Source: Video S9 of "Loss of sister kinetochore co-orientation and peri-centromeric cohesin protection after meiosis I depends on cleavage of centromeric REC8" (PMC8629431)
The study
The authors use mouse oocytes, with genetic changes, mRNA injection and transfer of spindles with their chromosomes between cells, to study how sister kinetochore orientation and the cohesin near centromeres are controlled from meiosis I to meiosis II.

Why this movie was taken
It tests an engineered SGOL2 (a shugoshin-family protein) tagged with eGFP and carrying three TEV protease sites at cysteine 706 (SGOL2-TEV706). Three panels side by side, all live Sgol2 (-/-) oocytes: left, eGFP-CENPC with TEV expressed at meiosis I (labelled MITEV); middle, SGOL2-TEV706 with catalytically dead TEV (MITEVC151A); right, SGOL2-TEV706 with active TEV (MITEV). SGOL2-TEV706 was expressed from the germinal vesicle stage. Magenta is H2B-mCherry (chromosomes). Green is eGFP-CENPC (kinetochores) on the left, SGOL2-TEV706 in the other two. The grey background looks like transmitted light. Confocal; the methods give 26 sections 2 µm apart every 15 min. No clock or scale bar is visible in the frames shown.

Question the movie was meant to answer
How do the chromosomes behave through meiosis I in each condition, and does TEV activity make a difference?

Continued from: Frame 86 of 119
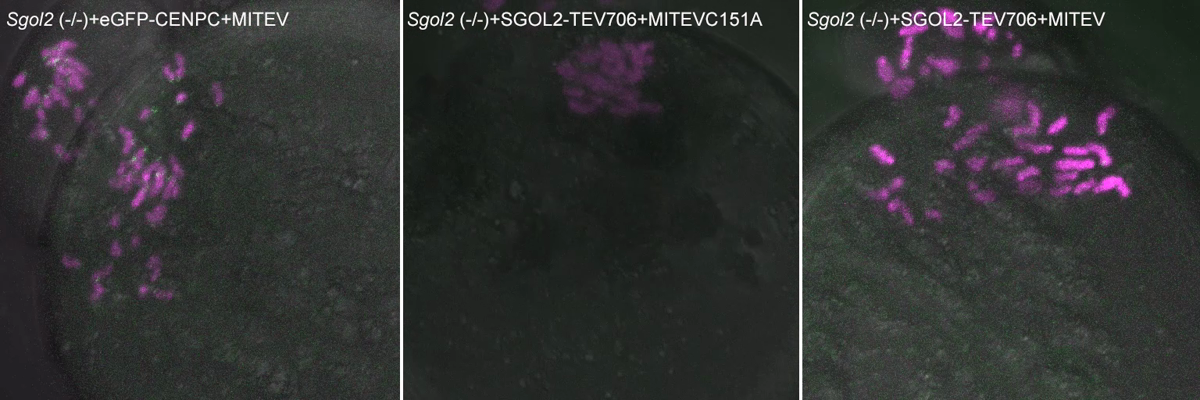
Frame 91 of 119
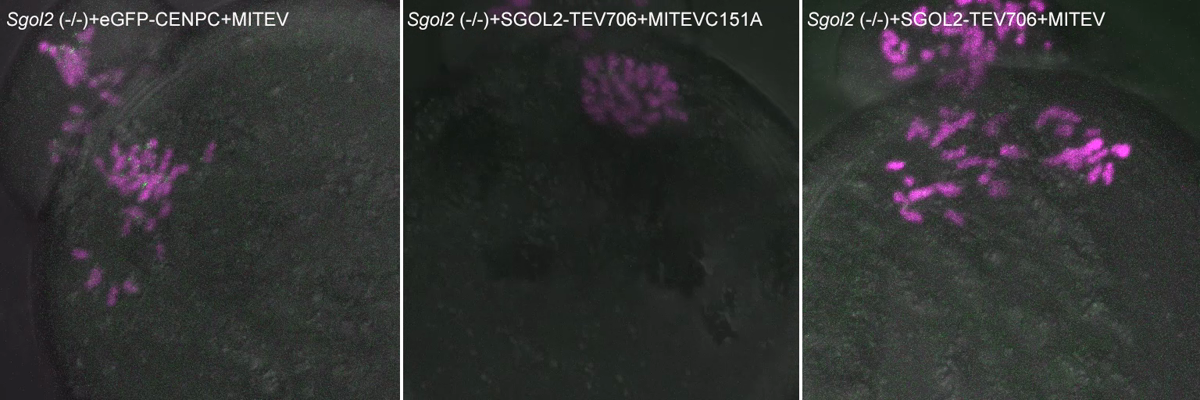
Active TEV leaves the oocyte's chromatids drifting into two loose groups, probably one near each spindle pole, with a few bodies between them. Within one jump, probably a single 15-minute sample, the parallel rods at one end converge into a bright, tapering bundle, while others collect at the opposite end of the scatter. With no attached sister to oppose the pull, each chromatid can follow its microtubules to either pole; a long curved body could still be a dyad or an overlap.

Without SGOL2, chromosomes draw back into a compact central cluster, but four or five remain stranded beneath the cortex on the side away from the polar body and one lies beside the cluster. Such gathering is probably transient, since earlier clusters also loosened.

With dead TEV, the set rounds into an array of closely spaced short bodies with no stragglers, as expected for a meiosis II plate turned toward pole-on view. Sisters are still not resolved, so intact dyads remain an inference.

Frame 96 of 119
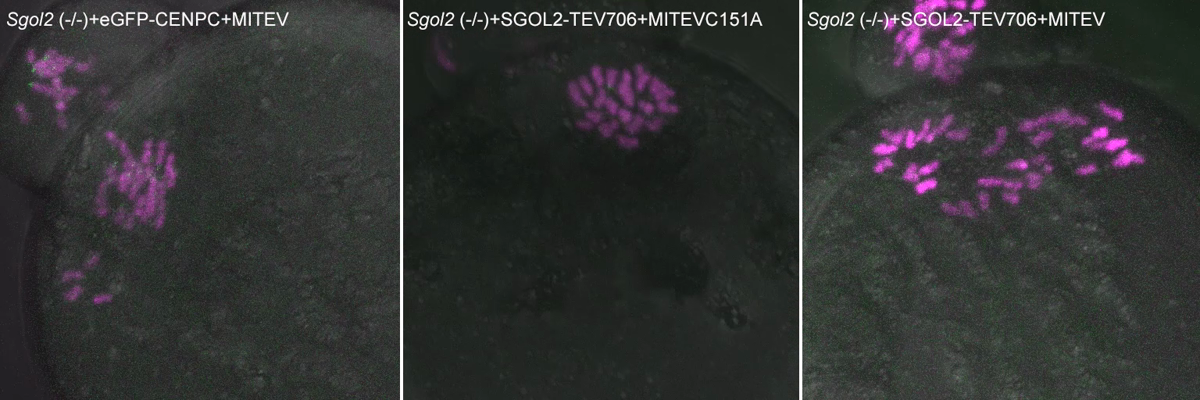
The dead-TEV oocyte now shows the meiosis II arrangement expected when sister cohesion survives. Its chromosomes form a single flat rosette beneath the cortex, seen nearly pole-on, with short rods radiating outward and none left outside. Balanced pulling on paired sister kinetochores probably holds this plate, while the arms are pushed outward. About 27 bodies can be picked out, more than 20 dyads, but separate arms of dyads could inflate the count, so cohesion is still inferred from alignment.

With active TEV, the tapering bundle loosens within probably one 15-minute sample into separate simple rods, so most of it was overlapping chromatids. Bodies still lie at both ends of the scatter, with many more strung between, so they keep moving without settling at either pole. The long curved body now resembles a chain of rods.

Without SGOL2, the cluster's chromosomes become more parallel and the nearby outlier is no longer distinct, but about four stay stranded beneath the cortex away from the polar body, so gathering remains incomplete.

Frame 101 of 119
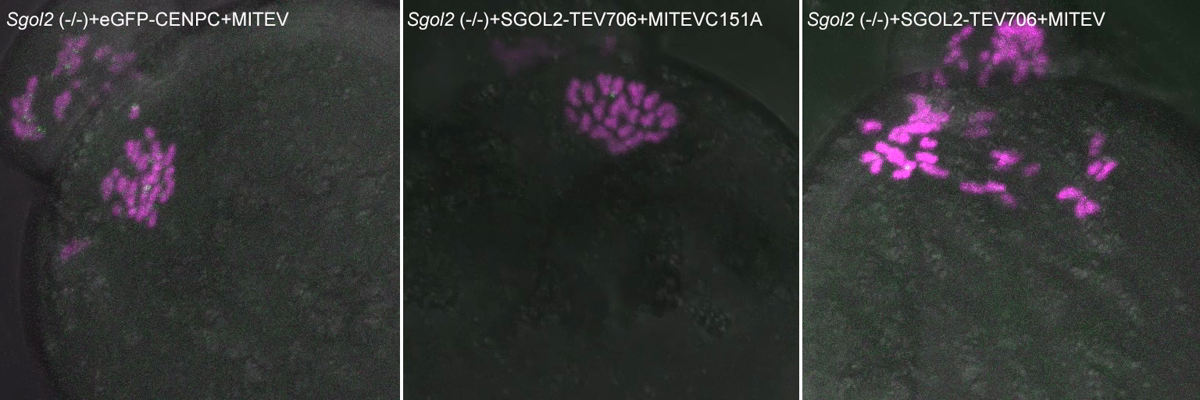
Active TEV leaves chromatids switching between the two ends of the scatter, as expected when no sister holds them in balance. Within one jump, probably a single 15-minute sample, many gather in a bright, crowded group at one end, while about five remain at the far end and only a few lie between. A bright SGOL2-TEV706 focus marks the crowded group, so some tagged protein or fragment persists there. The uneven split could be chance or a tilted spindle; without a synchronous parting of sisters, it does not look like anaphase II.

With dead TEV, the rosette holds its place without stragglers and carries a central SGOL2 focus. Several bodies now look bilobed or V-shaped, as dyads do when sisters are joined near centromeres, and about 23 can be picked out, close to 20. This makes cohesion more likely than alignment alone did, although touching neighbours could mimic pairs.

Without SGOL2, the subcortical stragglers shrink to one dim body or small clump, and another body with CENPC signal lies on the polar body side. The missing ones may have joined the cluster or left the imaged volume, so alignment remains incomplete.

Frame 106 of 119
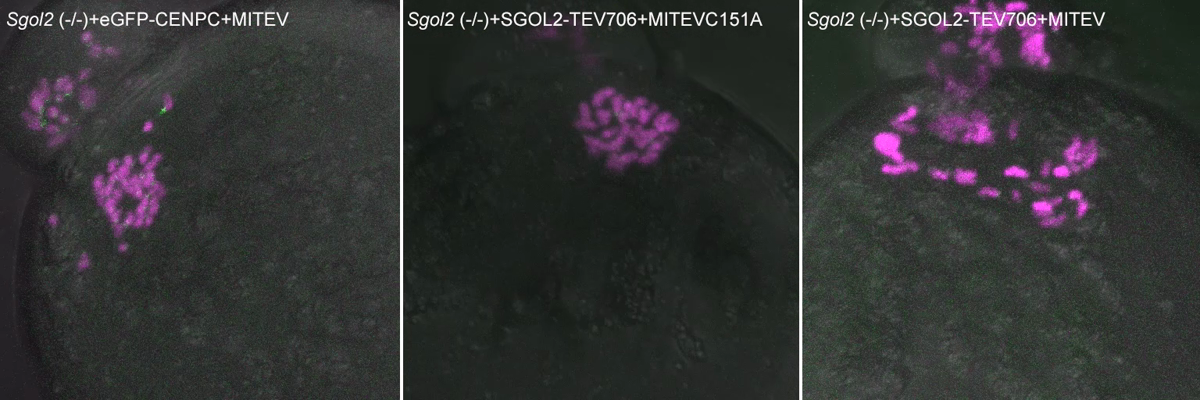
Without sisters to balance them, the chromatids in the active-TEV oocyte leave one spindle end and spread back toward the other. Within one jump, probably a single 15-minute sample, the crowded group breaks up. One bright clump and a few rods stay at that end, more bodies gather at the far end, and short rods form a chain between them. A dimmer group lies nearer the cortex, so the chromatids may be tracing the spindle's outer edges. The chain is staggered rather than a synchronous split into two sets, which again argues against anaphase II.

Without SGOL2, the central cluster opens into a hollow ring, perhaps chromatids around the spindle's outside. Two bodies, with a bright CENPC focus near one, lie on the polar body side and about three near the cortex on the other, so congression still fails.

With dead TEV, the rosette keeps its bilobed and V-shaped bodies and sheds none, still fitting cohesive dyads.

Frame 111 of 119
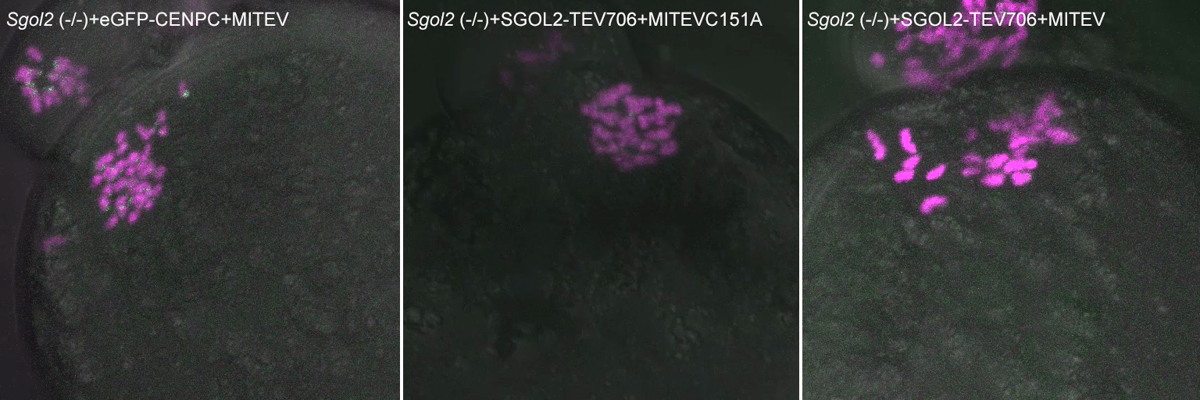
Without sister cohesion, the chromatids in the active-TEV oocyte are still being redistributed rather than settling. Within one jump, probably a single 15-minute sample, the chain between the spindle ends disappears. About six separate rods are left on one side and a larger, crowded group on the other, part of it dim and out of focus. The bright clump is no longer there, and the rods now at that end are short and mostly unbranched, so it was probably overlapping chromatids. The uneven groups include bodies lying between them, which still fits unstable attachment better than anaphase II. The polar body's rods spread too, and remain condensed.

Without SGOL2, the hollow ring fills in, so it was a transient arrangement or a passing view. Several bodies trail toward the polar body side. One lies farther out with a CENPC focus at its end, as expected for a chromatid with a single kinetochore, though unresolved sisters could look similar. A dim body remains on the opposite side.

With dead TEV, the rosette packs slightly closer without stragglers, still fitting cohesive dyads held in metaphase II.

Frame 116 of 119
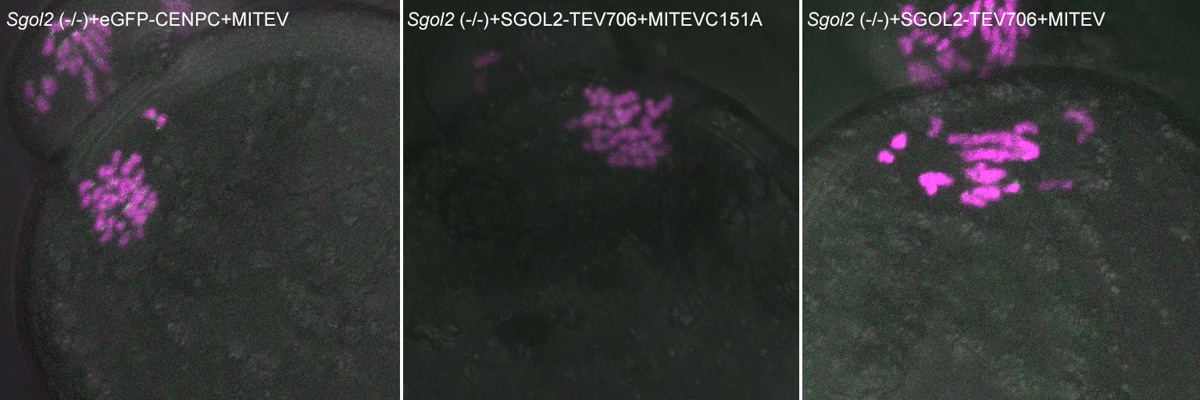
Microtubules are still moving the unpaired chromatids in the active-TEV oocyte, now drawing many of them into the middle of the scatter. Within one jump, probably a single 15-minute sample, its two uneven groups give way to a central stack of parallel rods, leaving two short bodies and a clump at one end and two dim bodies at the other. The rods lie along the line between the scattered ends, probably aligned with spindle fibres. Some bodies are long enough to be dyads, though chromatids overlapping end to end would look the same. The return toward the middle further weakens any reading of anaphase II.

Without SGOL2, the cluster rounds up and its dim outlier on the far side disappears from view. Two touching bodies remain apart toward the polar body, either a dyad or neighbouring chromatids, so alignment is still incomplete.

With dead TEV, the rosette loosens, with rods projecting from its edge, perhaps through a slight tilt, but sheds none. It still fits metaphase II arrest, with dyads held by cohesion that intact SGOL2 protected.

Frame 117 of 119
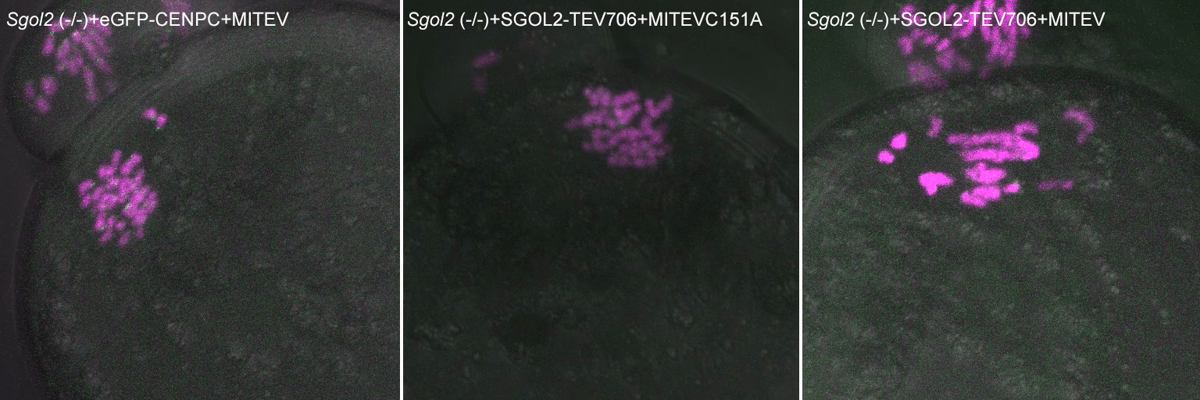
None of the three oocytes visibly changes its chromosome arrangement: every rod, cluster and outlier holds its place, even in the active-TEV oocyte, whose chromatids shifted widely at each earlier step. This interval therefore probably falls within one 15-minute sample, and the stillness is not evidence that unpaired chromatids have finally attached stably.

The contrast between conditions stands. With dead TEV, the chromosomes remain one rosette, fitting dyads held in metaphase II. With active TEV, the central rods still have bodies stranded at both ends, and without SGOL2 two touching bodies stay outside the cluster, as expected if sister cohesion was lost at anaphase I. SGOL2's protection of that cohesion is inferred from these alignments, since neither the cohesin nor its cleavage is imaged directly.

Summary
Bivalents part in meiosis I when separase cleaves arm cohesin. SGOL2 normally shields centromeric cohesin, keeping sisters paired for meiosis II. No clock is visible; the image changes once every five frames, so with 15-minute sampling the 24 samples span about 5.75 h.

All three oocytes began with undivided bivalents. The dead-TEV oocyte was in anaphase I at frame 31 (about 1.5 h), the oocyte without SGOL2 by frame 41 (2 h) and the active-TEV oocyte by frame 51 (2.5 h). Each put one chromosome set into a polar body.

The oocyte without SGOL2 then released many small bodies (frame 51), with stragglers persisting to the end. The active-TEV oocyte scattered mostly simple rods from frame 66 (3.25 h), which shifted repeatedly between the ends of the scatter. The dead-TEV chromosomes loosened at frame 46, regrouped, and from frame 91 (4.5 h) held a rosette without visible stragglers, fitting dyads in metaphase II. Sister cohesion was inferred, not imaged.

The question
The movie answers partly. All three oocytes separated homologs (frames 31, 41 and 51), so neither SGOL2 loss nor active TEV blocked anaphase I. TEV activity did matter afterwards. With dead TEV, chromosomes stayed together as a rosette of about 23–27 countable bodies, some V-shaped (frames 96–117). With active TEV, they scattered without forming a stable plate (frames 66–117), as did some chromosomes without SGOL2.

This fits SGOL2 cleavage exposing centromeric cohesin to separase. Before anaphase, about a dozen SGOL2-TEV706 foci showed with dead TEV (frames 1 and 6) but none clearly with active TEV, against a brighter background. Single foci did appear there later (frames 51 and 101), so some uncut protein or a tagged fragment remained. In a companion movie of the same study, active TEV expressed only in meiosis II left almost no foci on the oocyte chromosomes, yet they stayed in one group. Cutting SGOL2 is therefore not enough to scatter dyads; separase probably must act while it is cut. However, each condition here is one oocyte, equal expression is unproven, chromatids cannot be counted reliably, and active TEV with uncleavable SGOL2 is absent.

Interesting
1. Bivalents without SGOL2 often looked like longer parallel rods before anaphase (frames 1 and 36) than those with SGOL2-TEV706. Earlier work found that SGOL2 limits stretching by recruiting MCAK, independently of PP2A [PMC3816256]. Whether cut SGOL2 still does so is open: the active-TEV plate looked compact at frame 6. Confidence is low to moderate, since spindle tilt changes apparent length. Measure kinetochore distances in 3D with dead and active TEV.

2. The two oocytes lacking intact SGOL2 also divided later than the dead-TEV oocyte, by about 0.5 and 1 h. SGOL2 helps silence the spindle checkpoint, and oocytes without it extrude polar bodies about 2 h late [PMC3816256], so cutting SGOL2 might delay anaphase too. Confidence is low with one oocyte each and no common starting point. Time many oocytes from nuclear envelope breakdown with a securin reporter.

3. Active-TEV chromatids usually lay more widely scattered than those lacking SGOL2, although the latter spread about as far at frames 81 and 86 before regrouping. Cleaved SGOL2 fragments might alter kinetochore attachment, or the spindle might simply be longer or better viewed. Confidence is low. Label spindles, track kinetochores in many oocytes, and express each fragment in Sgol2-null oocytes.

4. Polar body chromosomes stayed condensed and came apart long after anaphase in both oocytes without intact SGOL2 (frames 71–117). The dead-TEV polar body set also strung out (frame 61) and still showed compact bodies late (frames 101–116), so this probably does not depend on losing SGOL2. The polar body may keep CDK1 activity and microtubules that move chromosomes. Condensation is fairly certain, its cause is not. Image tubulin and a CDK1 sensor.

